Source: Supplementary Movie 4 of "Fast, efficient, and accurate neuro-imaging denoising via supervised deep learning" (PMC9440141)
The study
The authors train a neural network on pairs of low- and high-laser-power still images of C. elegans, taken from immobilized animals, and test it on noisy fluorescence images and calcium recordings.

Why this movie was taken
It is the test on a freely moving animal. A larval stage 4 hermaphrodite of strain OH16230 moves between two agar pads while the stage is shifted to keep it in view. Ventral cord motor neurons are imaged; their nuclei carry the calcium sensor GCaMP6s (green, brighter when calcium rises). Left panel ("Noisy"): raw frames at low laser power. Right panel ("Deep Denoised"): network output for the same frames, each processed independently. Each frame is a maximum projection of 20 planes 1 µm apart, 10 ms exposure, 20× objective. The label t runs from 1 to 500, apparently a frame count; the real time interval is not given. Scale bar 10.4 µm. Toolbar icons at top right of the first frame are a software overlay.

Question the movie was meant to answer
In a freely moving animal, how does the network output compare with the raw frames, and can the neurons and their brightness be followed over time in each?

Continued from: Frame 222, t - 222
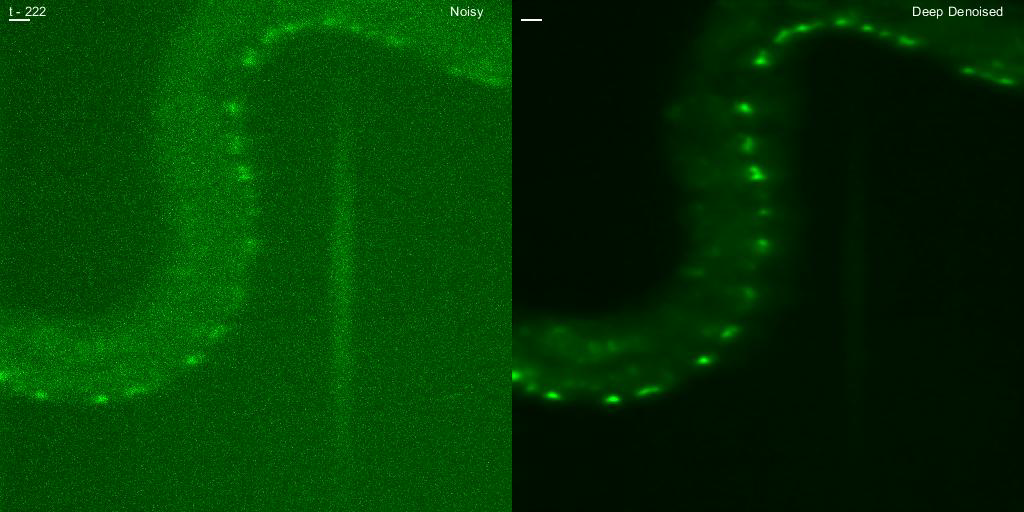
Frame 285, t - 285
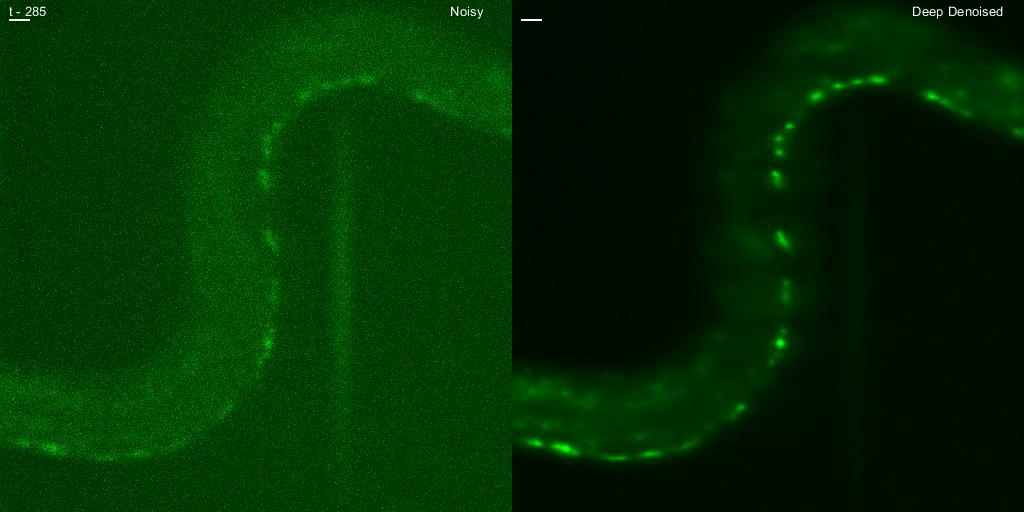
The worm leaves its pause by reversing, retraces its path for over 20 frames, and then resumes its earlier travel; command interneurons probably shift drive between A- and B-type motor neurons each time. From about t - 232, when nuclei streak along the cord, the motor neurons slide back down the limb toward the cluster end, at about 5-6 µm per frame between t - 241 and 252. The ventral bend meanwhile passes over successive nuclei toward the upper trunk, so the wave has turned too. The whole retreat exceeds 100 µm, stage motion included, and a shallow ventral bend forms on the lower limb.

The slide fades near t - 254 to 258. By about t - 262 the nuclei advance again, streaking along the cord at t - 265 to 267, toward the upper ventral bend. From about t - 275 to now, three neighbours near its entrance close from roughly 23 to 15 µm, supporting ventral shortening on entry.

The network output breaks the body near the outward bend around t - 253 to 264, although the raw haze continues there, so missing nuclei need not be silent. One nucleus brightens where it crosses the fixed streak, probably from added background rather than calcium. Local order can be followed, but identities across the whole interval and calcium transients are not established.

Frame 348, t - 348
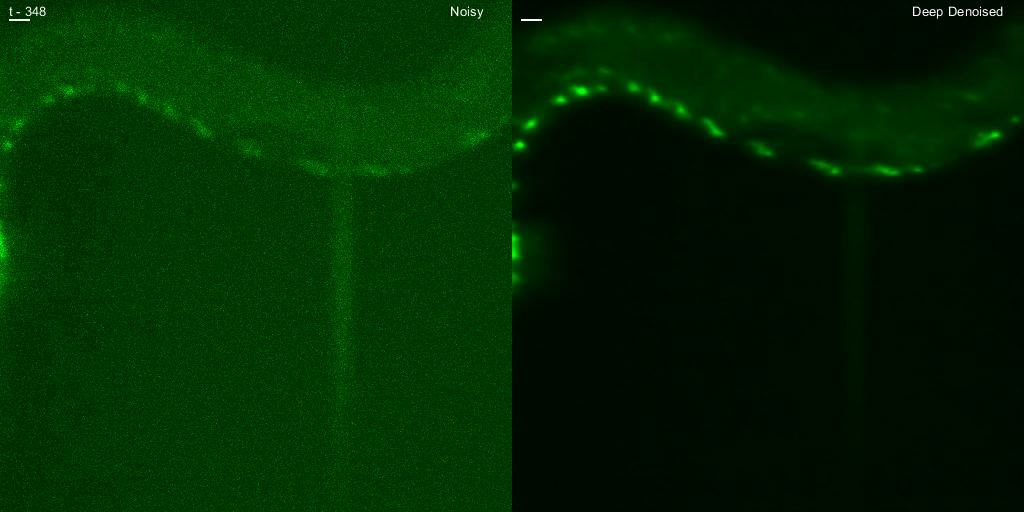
The worm keeps crawling along its own track in the same direction, speeding up near the end, and ventral contraction passes to successive trailing segments. Motor neurons on the limb advance toward the inner ventral bend by only about 10–14 µm between t - 317 and 327, then by roughly 45–55 µm between t - 337 and now, if a faint nucleus serves as the landmark. The limb's leftward displacement is probably partly stage recentring.

Two limb nuclei close from about 49 to 37 µm on approaching the bend (t - 317 to 337), while a pair leaving it separates from about 19 to 27 µm by now. This again fits ventral muscle shortening on entry and relaxing on exit, presumably with opposite dorsal changes.

The bright cluster returns behind the cord, supporting a ganglion at the trailing end, though not telling head from tail. Cord and gut appear dimmer in the raw frame as it enters, as before, so rescaling is likelier than falling calcium. Local order can be followed in the output, but no calcium transient is established.

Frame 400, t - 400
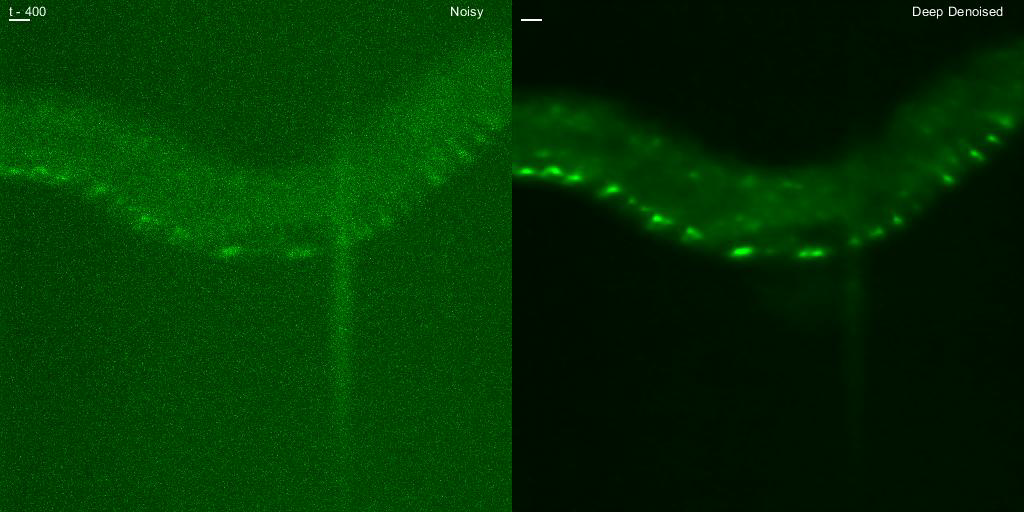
The worm carries its bend onward, then reverses and retraces its path, probably shifting A/B-type motor neuron drive. From t - 357 to 391, the outward crest passes from a single nucleus, over its neighbour and a close triplet, toward the cluster end. Between about t - 394 and 397 the nuclei streak along the cord and slide roughly 50 µm back toward the cluster end. The crest then travels the other way, so by t - 400 that single nucleus is back at the crest and the triplet has returned to the limb before it; stage recentring adds to the later displacement.

The gap from the single nucleus to the double spot ahead falls from about 40 to 27 µm as they leave the crest, then recovers to about 36 µm, so ventral shortening is probably undone too.

Spacing lets these cells be followed in the output, while the raw frame often loses the triplet's faint members. The single nucleus looks brighter when compact near t - 383, but less smear could explain that; no calcium transient is established.

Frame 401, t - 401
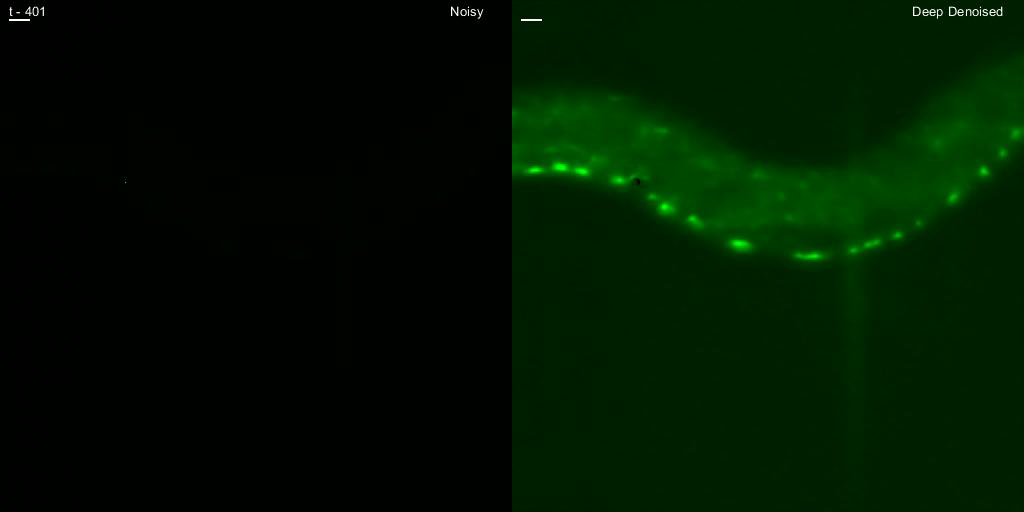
The worm's body bend is travelling along the trunk, from the single bright nucleus toward the double spot and the fainter group beyond. Nuclei on the cord's flank behind the crest shift dorsally by about 4-7 µm, while those ahead move ventrally by about 4-10 µm. Both shifts shrink toward the ends of the visible cord, which suits a moving bend better than stage motion or a simple swing of the body. The single-to-double gap stays near 36 µm, so local ventral shortening is not evident in this step.

The triplet followed earlier lies on the other side of the single nucleus, toward the cluster end. The bend is therefore moving away from that end, opposite to t - 357 to 391, and the reversal seen by t - 400 is continuing.

The raw panel blacks out again, but this isolated speck overlies the cord, and the output's dark hole there could hide part of a neuron. Limb nuclei look more compact than before, probably from less smear. With gut glow raised too, no calcium rise is established.

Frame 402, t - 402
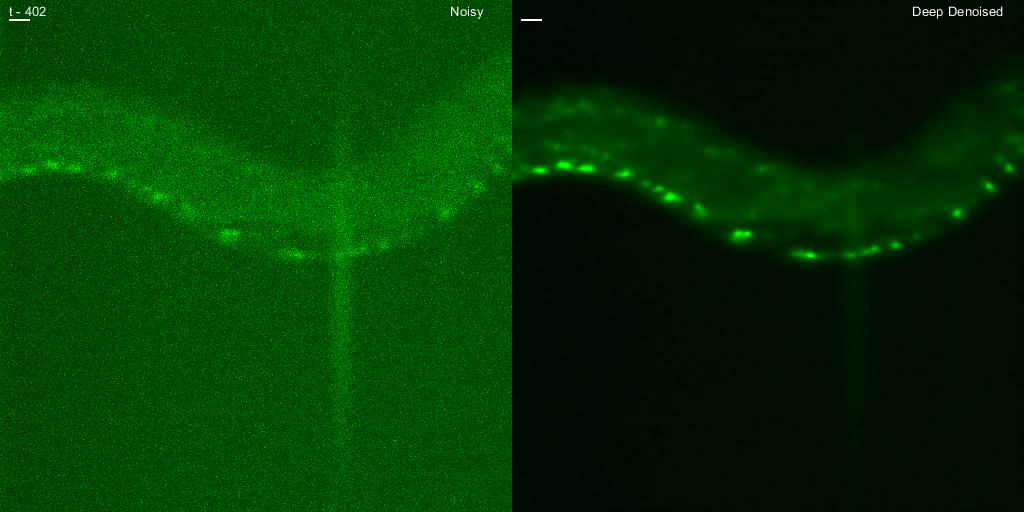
The worm's bend keeps moving along the trunk for a second step in the same direction, away from the cluster end and toward the fainter neurons beyond the double spot. Nuclei behind the outward crest shift dorsally by about 4-5 µm and those ahead ventrally by up to about 7 µm, while those near the crest move much less toward either side. The wave reversal seen by t - 400 is therefore holding rather than flickering back. Neighbouring gaps hold, including about 35 µm between the single nucleus and double spot, so the muscles are probably changing bend angle faster than they visibly change ventral length.

The "single" nucleus now shows two touching lobes in both panels, so it may be two neighbouring neurons that smear or viewing angle had merged.

Raw signal returns with the brighter nuclei where the output places them, and no bright neuron appears where the dark hole was. Gut glow and one faint flank nucleus fade together, probably from rescaling; no calcium transient is evident.

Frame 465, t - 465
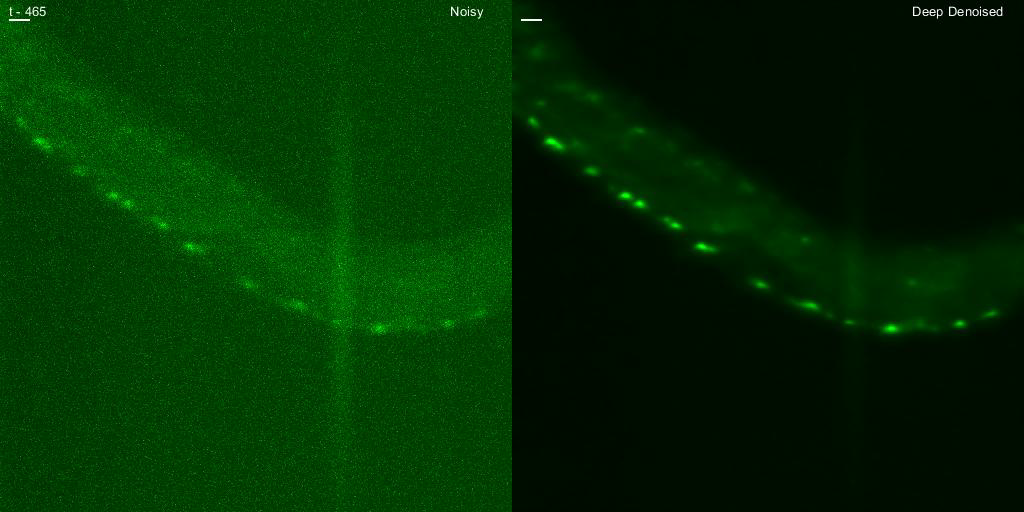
The worm completes about one undulation, its reversed bending wave still running away from the cluster end, toward the double spot and the neurons beyond. The ventral inner bend reaches the lobed nucleus by t - 413. The next outward crest reaches that nucleus near t - 433, about 34 frames after the previous crest there, the double spot near t - 444, about 42 frames after, and a bright nucleus farther on now, so the wave slows. Relative to the bends, the motor neurons pass the opposite way, toward the cluster end, as expected if pad friction converts the wave into thrust, though the following stage hides most of the travel. The limb toward the cluster end, now leading, stays straight, with no new bend visible there yet.

The lobed-to-double gap shortens from about 35 to 27 µm around the inner bend, then recovers by t - 433, fitting ventral muscle contracting and relaxing. The same gap shortened similarly before t - 400, when the wave ran the other way, so the shortening follows bend phase rather than travel direction.

The spacing pattern keeps these cells recognizable in the output, and many in the raw frame. The bright crest nucleus may have risen, but focus could explain it.

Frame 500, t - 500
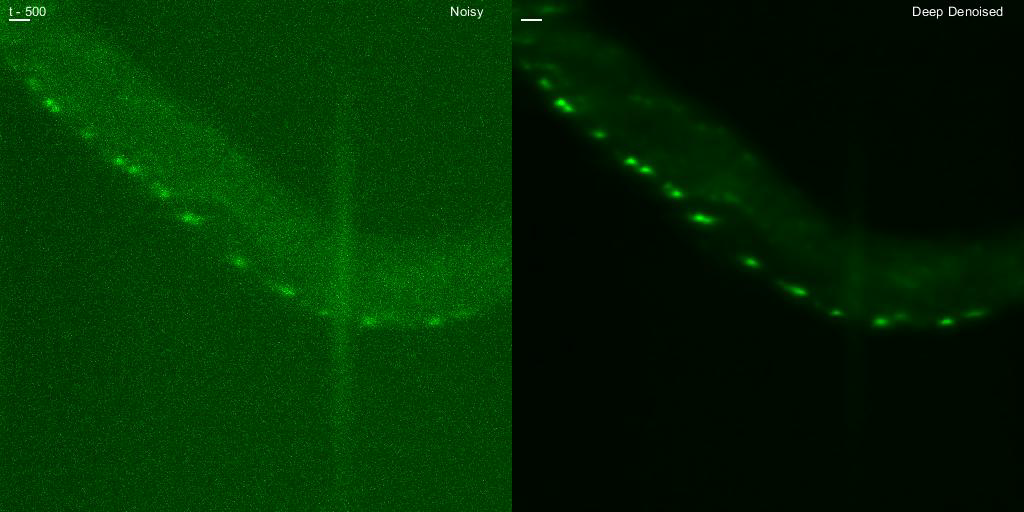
The worm's travelling wave has stalled, extending the slowing seen by t - 465. The outward crest first moves one or two nuclei farther along the cord and flattens by about t - 477 to 483. It then deepens again near the bright nucleus that marked it before, as the cord just behind it bows outward by about 5–6 µm. Ventral muscle there has probably shortened slightly and then been stretched again, with dorsal muscle doing the opposite. A pause or hesitation between A- and B-type motor neuron drive would fit, but this movement is too small to establish a reversal.

The motor neurons slide little along the cord after t - 477, and neighbouring gaps stay within about 2 µm of their earlier values. The upper flank's net shift of nearly 20 µm, mostly early, is probably body swing plus stage motion.

With less smear, nuclei look compact, and their order can be followed in the output and, for brighter cells, in the raw frames. The possible rise in the bright crest nucleus at t - 465 does not develop into a clear transient, so cell tracking remains stronger than calcium readout.

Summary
The worm crawls as motor neurons drive ventral and dorsal muscle alternately, passing bends along the body; pad friction turns these into thrust. GCaMP6s in motor neuron nuclei marks the ventral cord and could report activity. Until about t - 76, bends travel toward the upper trunk, about one per 31 frames, while the nuclei loop almost in place in view. After a pause the wave turns near t - 90, and by t - 121 to 136 the nuclei slide along the cord's track as ventral bends pass to trailing segments. A bright, probably ganglionic cluster trails during this travel (t - 140 to 154, t - 348). The worm retraces its path at about t - 154 to 159, pauses before t - 205 and at t - 219 to 222, and retreats by over 100 µm from about t - 232 to 253 before resuming. Near t - 394 it reverses again: bends then run away from the cluster end, with a cycle lengthening from about 34 to 42 frames, until the wave stalls at t - 477 to 500. Command interneurons shifting A- and B-type drive could explain these changes, but neither the head nor those cells' identities are seen, so forward cannot be told from backward.

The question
The movie answers partly. The output shows faint nuclei more distinctly and darkens the background; brighter nuclei match the raw frames (t - 1, t - 61, t - 500). Order and spacing let neurons be followed over stretches in the output, and the brighter ones often in raw frames. Continuous identity across all 500 frames is not established. Smear merges neighbours in both panels (t - 157, t - 396), and the output broke the body near t - 253 to 264. Raw blackouts (t - 11, 12, 60, 122, 135, 219, 221, 401) reflect display scaling, since the cord is still faintly present in several of them; outlier specks often left holes or false spots in the output. Over t - 23 to 92, the peak brightness of tracked nuclei relative to their neighbours rises and falls together in both panels (correlations about 0.5 to 0.95), so the output largely keeps what the raw frames contain. No calcium transient is established, and there is no high-power or calcium-independent reference.

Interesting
First, spacing between ventral nuclei changes with bend phase: one gap goes from about 35 to 27 µm and back between t - 402 and t - 433, and did much the same before t - 400 with the wave running the other way. Nuclei may report local tissue strain, which could matter for proprioception. I am fairly confident of the change, less that tilt does not contribute. Tracking in 3D alongside a muscle calcium sensor would test this.

Second, the nucleus below the close pair dims near t - 42 and t - 71 to about three quarters of its usual brightness, in both panels, and a nucleus just above the pair dims later, near t - 50 and t - 80. The delay follows the bend, so this could be a bend-locked motor neuron rhythm. Confidence is low, since focus and tilt follow the bend too. A calcium-independent red nuclear marker, identified cells and more cycles would test it.

Third, travel direction changes several times: near t - 90, t - 154, t - 160, t - 232, t - 260 and t - 394. At the longer changes (t - 90, 232, 260 and 394) the bending wave turns with the slide of the nuclei. This may reflect shifting command drive, or pad resistance. In other work bends run from head to tail in forward and from tail to head in backward crawling (PMC5780044), so the head end would settle which bouts are which. I am confident of these turns, unsure of their cause. Recording AVA and AVB with head position, frame timing and stage coordinates would test it.

